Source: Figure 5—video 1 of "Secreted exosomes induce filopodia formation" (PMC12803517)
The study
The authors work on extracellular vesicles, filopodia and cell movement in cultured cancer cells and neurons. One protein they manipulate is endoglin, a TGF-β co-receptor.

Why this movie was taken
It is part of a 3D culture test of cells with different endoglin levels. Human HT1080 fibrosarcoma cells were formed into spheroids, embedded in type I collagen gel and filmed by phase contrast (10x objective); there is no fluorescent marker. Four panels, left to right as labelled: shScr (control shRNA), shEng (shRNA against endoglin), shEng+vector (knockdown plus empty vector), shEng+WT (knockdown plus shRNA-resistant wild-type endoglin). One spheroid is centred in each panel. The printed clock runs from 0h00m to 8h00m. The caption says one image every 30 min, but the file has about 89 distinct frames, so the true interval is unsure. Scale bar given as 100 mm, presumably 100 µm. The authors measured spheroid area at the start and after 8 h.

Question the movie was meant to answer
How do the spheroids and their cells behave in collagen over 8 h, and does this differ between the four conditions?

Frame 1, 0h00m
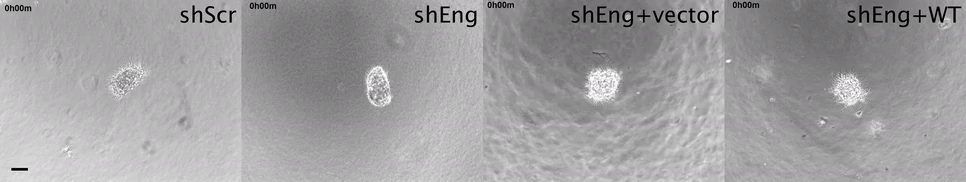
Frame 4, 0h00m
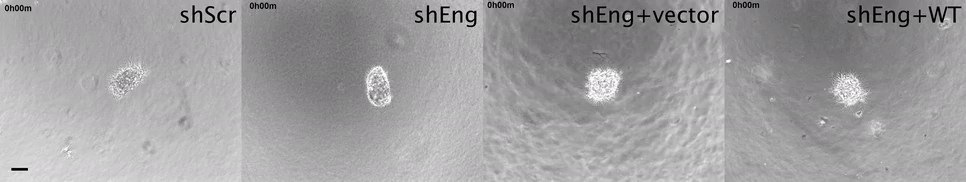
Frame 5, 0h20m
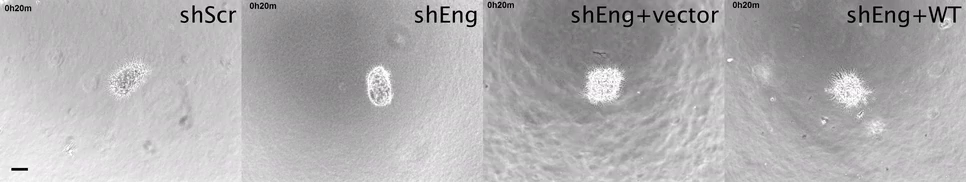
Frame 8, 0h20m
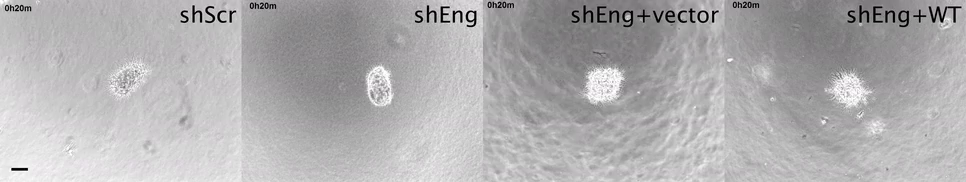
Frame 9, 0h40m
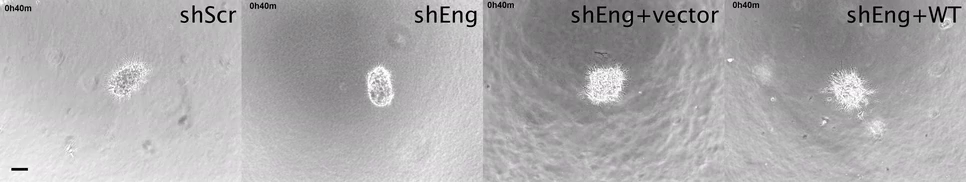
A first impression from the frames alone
Rescue cells scatter as individuals, while control cells advance as dense, connected radial files. Seen: by 8h00m both outgrowths reach similar distances. The control is a dense, nearly continuous sunburst around a persistent core, whereas the rescue is a sparse cloud of separate teardrop and elongated cells around an opened core. A rescue that only restored endoglin should restore the control mode of invasion as well as its extent. Inference: re-expressed endoglin above the native level may weaken cohesion or speed rear release. Alternatively, this spheroid was loosely packed or its gel differed.

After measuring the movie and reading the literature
Rescued spheroid breaks up more than its control
In one pair of tumour-cell clusters, the one with endoglin put back spread about as far as the control but into a sparser, more broken-up cloud, and the movie cannot show whether endoglin, the gel, the focus or chance caused it.

The tests that would decide this finding cannot be run here: there is 1 rescue spheroid and 1 centred control, no nuclear or membrane label, and no depth information. What follows concerns those two spheroids only.

The authors ask whether endoglin helps HT1080 fibrosarcoma cells leave a spheroid and enter collagen, and measure area. The first reader noticed that control and rescue reach similar distances but look different. That is seen. With satellite cluster and debris masked, 34% of the rescue signal lies outside the largest object at 8 h against 6% in control, at radii of 62 and 55 px. The size depends on threshold, but rescue is higher at 6 of 6 thresholds, also when matched for front or area, and in 8 of 8 wedges at threshold 10. Randomly thinning the control gives only about 0.13.

Three results cut the claim down. First, 51-70% of the detached area is in pieces above 60 px, probably several cells each, so scattering as individuals is not shown. Second, blurring reverses the order in 2 of 4 settings, so focus could contribute. Third, the visible edge of a second control outgrowth looks looser than the centred control (by eye). The control also sheds cells at its rim, and its files cannot be called connected at 6 µm per pixel (inference). What stands is a sparser, more broken-up rescue outgrowth.

The cause is untested. The spheroids differ before invasion: control and knockdown have dark centres, vector and rescue bright ones. They were pooled into a hand-made gel dome. Rescue endoglin is not significantly different from control, so excess is unsupported, though unevenness between cells is unmeasured. A pure batch effect is weakened, since the vector spheroid shares the bright start yet detaches little, but it also invades less. The rescue front leads by 1h40m, so speed may contribute.

Figure 5F prints these images but plots only area, where rescue equals control; the text does not compare modes. The nearest opened paper shows detachment separating from extent in melanoma spheroids under low pH. HT1080 radial invasion and gel-dependent patterning in melanoma are also known.

I judge ordinary spheroid and gel variation most likely (about 65%) and an endoglin-specific effect on cohesion about 8%. The modest lesson is that an area score called two visibly different outgrowths equal. Many matched spheroids with labelled nuclei and scored detachment would settle it.

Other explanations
1. Faster cells outrun neighbours without weaker adhesion: about 15%. FOR: WT front leads at 1h40m, break-up later at threshold 14. AGAINST: at equal front WT is still more broken up at 6 of 6 thresholds; at threshold 18 it is already ahead at 2h40m.

2. Optical cause (focus, depth, sharpness): about 12% as the whole cause, likely a part. FOR: order reverses in 2 of 4 blur settings; size depends on threshold. AGAINST: unblurred direction holds at 6 of 6 thresholds and gaps between cells are visible by eye.

3. Re-expressed endoglin (or uneven expression between cells) weakens cohesion or speeds rear release: about 8%. FOR: WT breaks up more than shScr at matched area and front. AGAINST: rescue endoglin is not significantly different from control, with triplicates about 0.65-1.5 in lysate and 0.9-1.15 in small EVs, read by eye; half or more of the detached area is clumps. G418-selected stable line, unevenness unmeasured.

4. Satellite cluster and debris counted as escapees: rejected as main cause; effect survives their exclusion.

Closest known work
Nearest opened: PMC5304230. MV3 melanoma spheroids in collagen: low pH doubles the percentage of detached single cells while total invasion falls. Same: detachment and extent separate. Different: cells, cause, and counted nuclei. Left as new: only one unreplicated endoglin-rescue spheroid with control-like reach and more break-up.

PMC4791242 (opened): HT1080 spheroids in collagen invade with radially aligned cells; same cells, no endoglin.
PMC6971071 (opened): HT1080 spheroids scored by area, length and detached cells, in Matrigel; similar readout, no endoglin.
PMC10753497 (opened): MV3 invasion pattern changes with collagen density and geometry; supports the gel rival.
PMC12803517 (source, opened): same spheroids, area only.
Abstract or listing only, not opened: PMC6444238 (CD105 knockdown in renal cancer cells lowers N-cadherin and motility), PMC4728450 (endoglin silencing in B16 reduces migration), PMC4805714 (endoglin supports endothelial-mural adhesion). PMC5763795 opened but only the abstract was available.

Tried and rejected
Satellite and debris as source: masked, effect remains. Background noise: vector is roughest but detaches little. Starting size: close, 800 v 912 px. Simple dilution: gives about 0.13, not 0.34. One odd sector: rejected, WT higher in 8 of 8 wedges at threshold 10. Endoglin excess as a group effect: not supported. Sharpness: NOT rejected, blur reverses the order in 2 of 4 settings. 'Individual cells': not upheld, 51-70% of detached area is in larger pieces. The first segmentation failed on the WT panel width and was redone. Seven literature searches found no endoglin rescue with altered invasion mode.

